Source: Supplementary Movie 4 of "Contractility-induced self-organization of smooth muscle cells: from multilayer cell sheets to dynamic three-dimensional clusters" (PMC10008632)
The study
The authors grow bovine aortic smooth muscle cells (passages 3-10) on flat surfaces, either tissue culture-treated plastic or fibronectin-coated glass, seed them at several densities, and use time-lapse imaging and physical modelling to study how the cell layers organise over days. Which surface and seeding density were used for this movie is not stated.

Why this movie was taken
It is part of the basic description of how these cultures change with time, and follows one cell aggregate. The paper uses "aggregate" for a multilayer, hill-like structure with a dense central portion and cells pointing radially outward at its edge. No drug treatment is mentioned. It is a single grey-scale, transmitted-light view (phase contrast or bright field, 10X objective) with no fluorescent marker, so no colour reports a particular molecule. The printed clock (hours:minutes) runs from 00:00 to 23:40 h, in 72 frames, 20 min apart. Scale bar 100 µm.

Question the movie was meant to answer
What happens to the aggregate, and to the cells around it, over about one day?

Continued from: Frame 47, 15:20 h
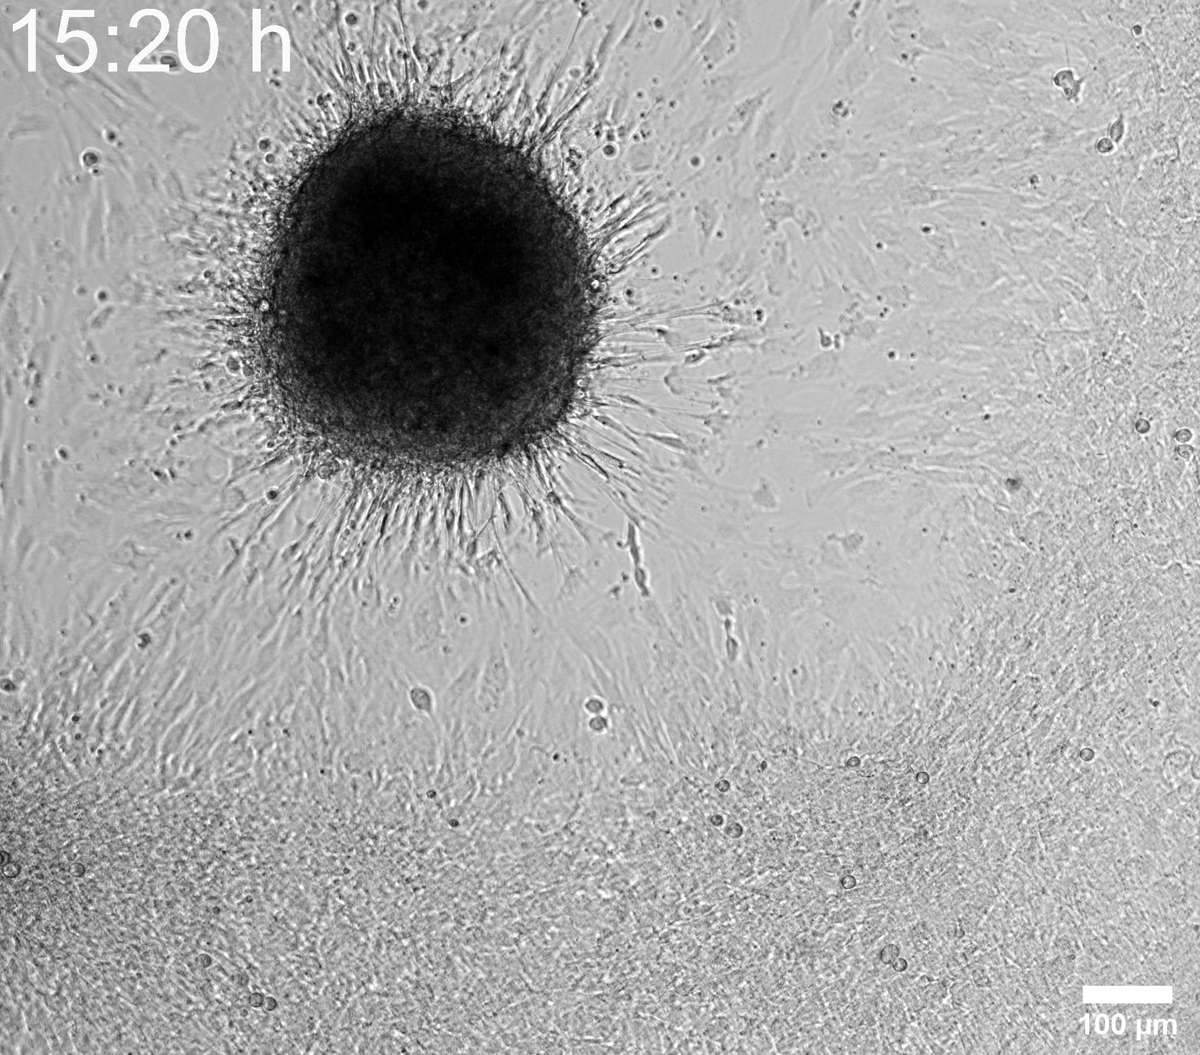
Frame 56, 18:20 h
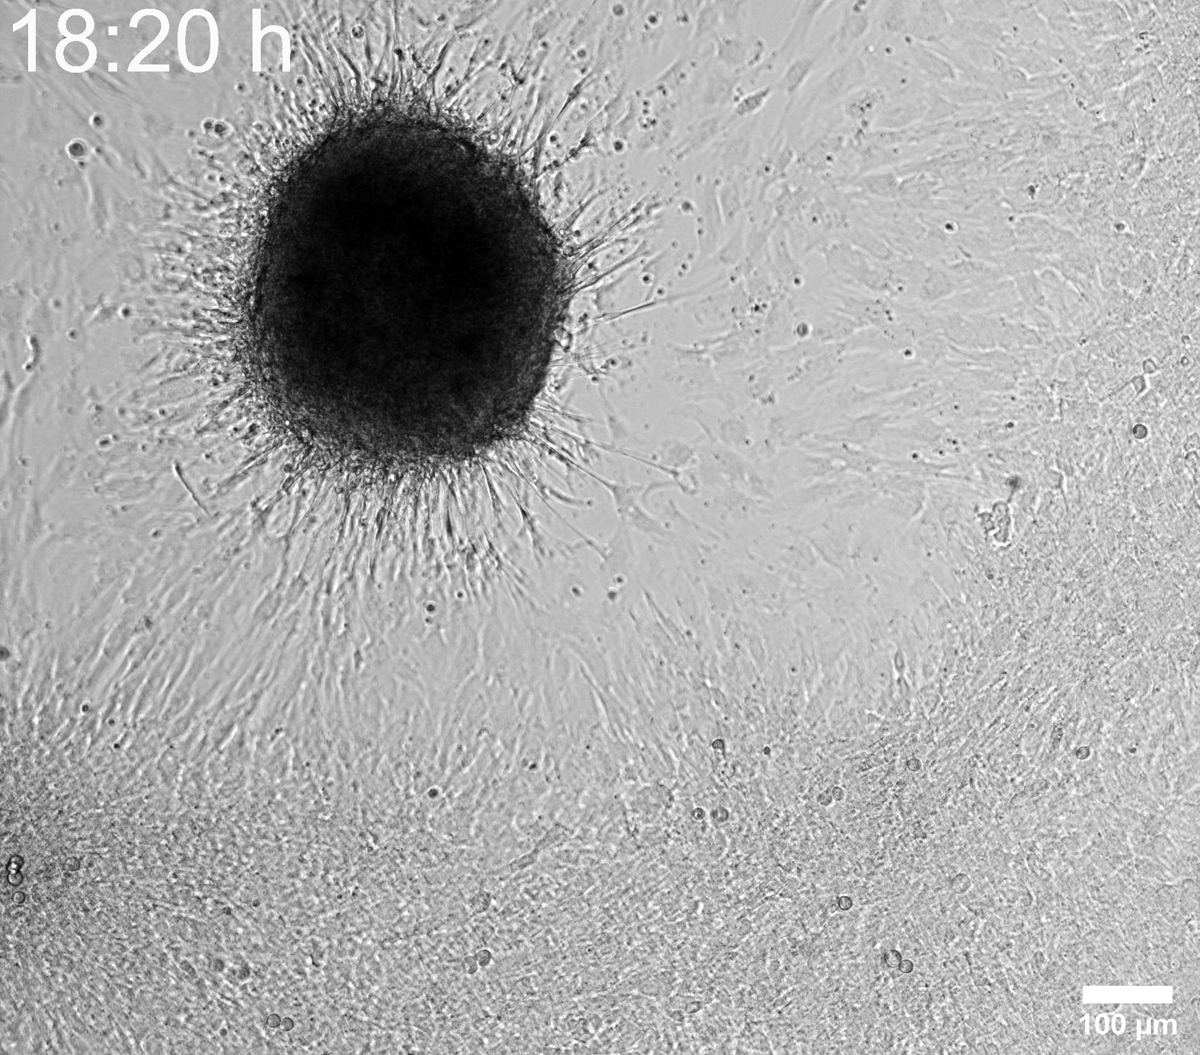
The mound is now creeping more than shrinking. Over 3 h its torn side draws in by 30-40 µm while the opposite flank bulges out by 15-20 µm, so it narrows only modestly. Its core texture moves 15-25 µm the same way and the sheet shows no comparable shift, so the whole mass is moving.

Anchorage probably biases the movement. Much of the torn side's fringe facing the wide gap disappears between 15:20 and 16:00, leaving a few thin strands. In those 40 min the margin withdraws at about 20 µm per hour, roughly twice its speed before and after. Lost adhesions there would let tethers on the dense opposite fringe win the tug-of-war. But the margin was already retreating, so tether loss may have hastened the creep without starting it, and the withdrawing margin could itself have stripped or pulled in those cells.

Around it, repopulation continues. The earlier pairs flatten by about 16:40. A cell at the sheet border rounds up around 16:40-17:00, becomes a pair by 17:20 and has largely re-spread by 18:20. A rounded cell within the dense sheet also becomes a pair by 16:20, so division is not confined to the cleared ground. The wide gap remains sparse.

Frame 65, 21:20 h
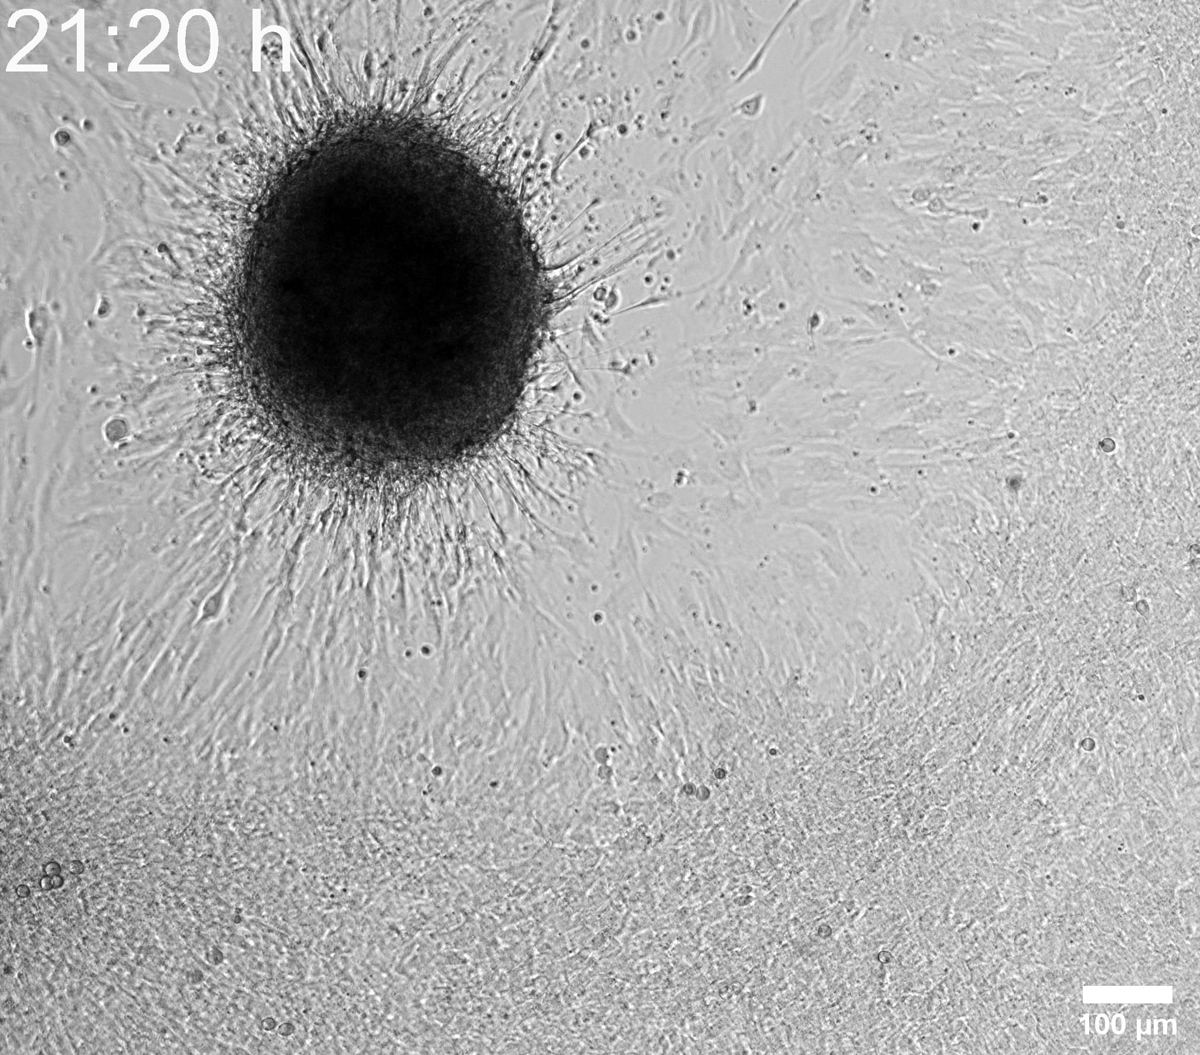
The mound is now moving more than it is compacting. Over 3 h its torn side draws back by about 20 µm and its opposite flank advances by about 15 µm, with no matching shift of the sheet. Its width therefore falls by only about 5 µm and its footprint by 2-4%. The creep has also turned obliquely toward the sheet: the far end draws in by about 10 µm, the sheet-facing margin advances by up to 15 µm, and the core texture moves with them. The mass is moving toward the flanks where its radial fringe is densest.

A remaining torn-side tether, the long thin strand that reached a flat cell in the gap, is gone by 21:20, which would weaken resistance further. The other strands probably still bear load, since the margin is drawn to a slight point where several converge. Between them it is rounding, so cortical tension probably still smooths the surface.

Around the mound, cells continue to cycle. Two pairs of rounded cells stand in the gap at 19:20, and a cell rounded beside the torn margin at 20:20-20:40 is a pair by 21:00, probably all divisions. Radially aligned cells are filling the strip between mound and sheet, while the wide torn-side gap stays sparse.

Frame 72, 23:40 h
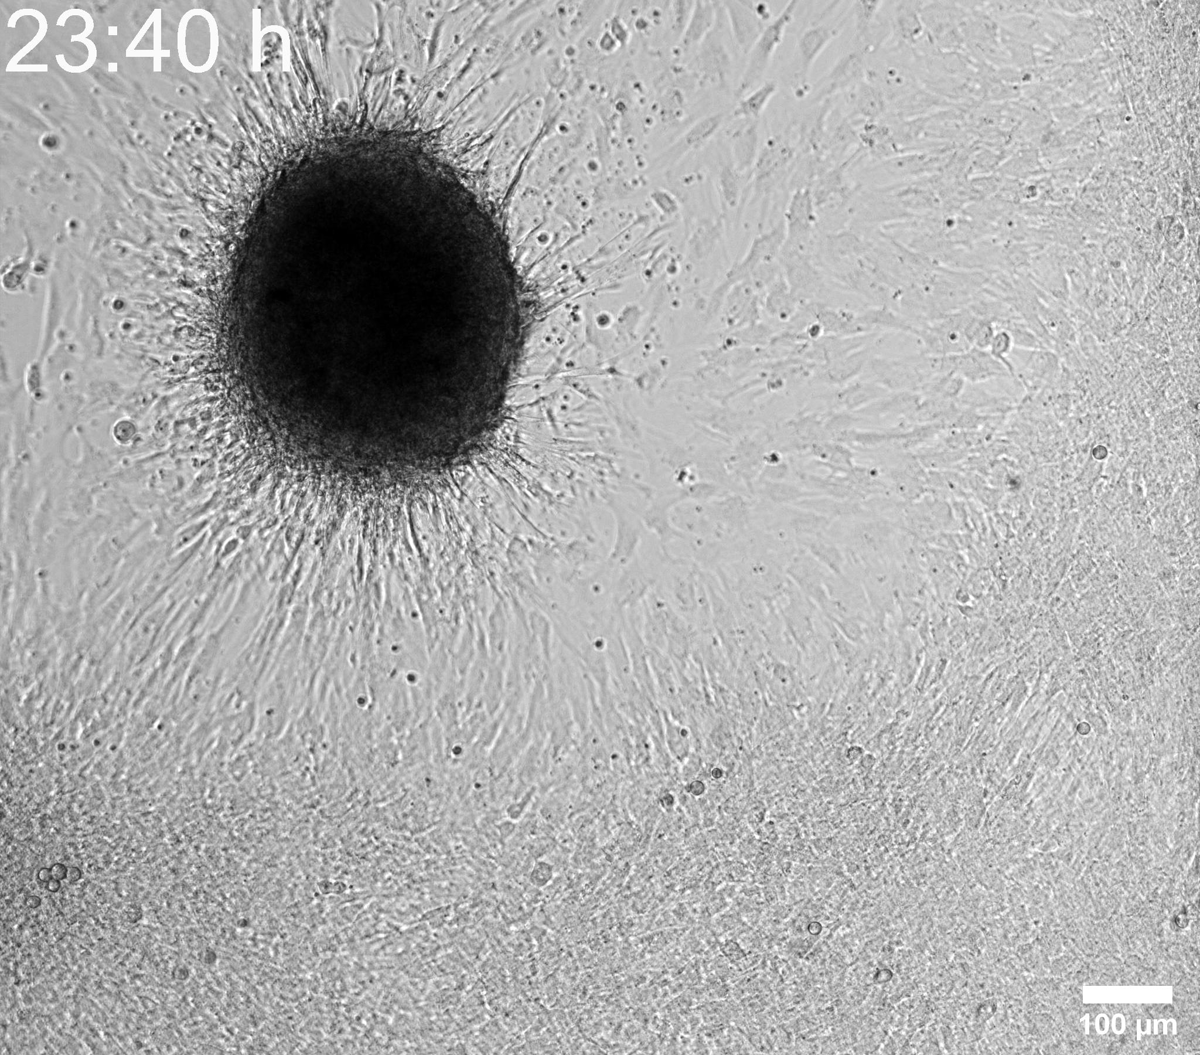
The mound ends the day still under tension and still creeping, obliquely away from its torn side and toward the sheet. In 140 min its torn side draws back by about 20 µm and the opposite flank advances by 10-15 µm; the far end from the sheet pulls in by 10-15 µm, while the sheet-facing margin advances by about 5 µm. The core texture moves the same way and the sheet shows no matching shift. Its footprint falls by only 2-4%, so slow compaction accompanies the movement, and the mound is now about 340 by 400 µm.

Remaining tethers still shape the surface. The torn margin is pulled to a point where strands converge, sharpest around 22:40-23:00 and blunter by 23:40, probably as some yield or shorten. A thick strand stands out farther along that flank, perhaps cells gathered by the withdrawing edge.

Cells in the gap are dividing in plain view. Two cells become pairs between 22:00 and 22:20 and stretch into elongated daughters by 22:40-23:00; a third rounds up at 22:40 and is a pair at 23:00, and a fourth is a pair at 23:40. Over the day, the mound detached from its neighbour, compacted and crept. Radially aligned cells thickened the strip between mound and sheet, the wide gap stayed thinner, and the mound never spread back out.

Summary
Smooth muscle cells pull through actomyosin on neighbours and substrate, so an aggregate's shape probably reflects tension and cohesion against adhesion. At 00:00 the mound, about 450-500 µm across, was tied to the sheet by a broad bridge of aligned cells. By 03:00 the bridge had thinned while the mound barely changed size, and by 03:20 it had broken; both sides recoiled within one 20-min interval, too fast for ordinary crawling. The mound then rounded and compacted, losing about 8% of its footprint in each of the next two 3-h intervals and progressively less later. From around 11:00-12:00 it also crept away from its torn side, fastest around 15:20-16:00 as much of the fringe there disappeared, and after 18:20 obliquely toward the sheet. It ended near 340 by 400 µm, uniformly dense and still fringed by radial cells. Meanwhile the sheet's compressed edge relaxed, and cells around the mound rounded into pairs and re-spread throughout the day, including before the break. Radially aligned cells thickened the strip between mound and sheet from about 12:20 onward; the wide torn-side gap remains thinner.

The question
Over a day, the aggregate separates from the sheet, compacts, rounds and shifts position; it does not spread back out. Cells around it keep a radial arrangement, divide and partly refill the cleared substrate, while the sheet recoils briefly and then mostly stays put. The movie answers this clearly for shape and detachment: compare 00:00, 03:00 and 03:20, then 12:20 and 23:40. It answers only partly for mechanism and cell fate. Tension is inferred from recoil, cell height and number are not measured, and crawling, division and cell loss cannot be fully separated. This is one aggregate, so how typical its tearing is remains unknown, although aggregates in two companion movies of the paper also shift position as they compact.

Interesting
First, the centre of the mound's footprint moves roughly 80 µm between 12:20 and 23:40, and the texture of its core travels about 50 µm the same way. Unequal anchorage may steer it, but the creep began before the main loss of torn-side fringe. I am confident of the movement, but less so of the cause; laser-cutting tethers on one side, with traction force microscopy, would test it.

Second, the mound's footprint falls roughly 30% after the break while its slope darkens. Cells may be piling higher, packing tighter or being lost. The shrinkage is clear, its basis is not; confocal height maps with nuclear and death markers would separate these, and blebbistatin would test for myosin. In mesothelioma cultures, similar nodules form by myosin II contraction even when proliferation is blocked (PMC7675981).

Third, divisions are conspicuous in the thinly populated ground, before as well as after the break. Free space may promote cycling, perhaps through YAP signalling, but cells in the dense sheet divide too and are harder to see, so enrichment is uncertain. EdU labelling or a FUCCI reporter, with YAP staining, could compare gap, fringe and sheet.

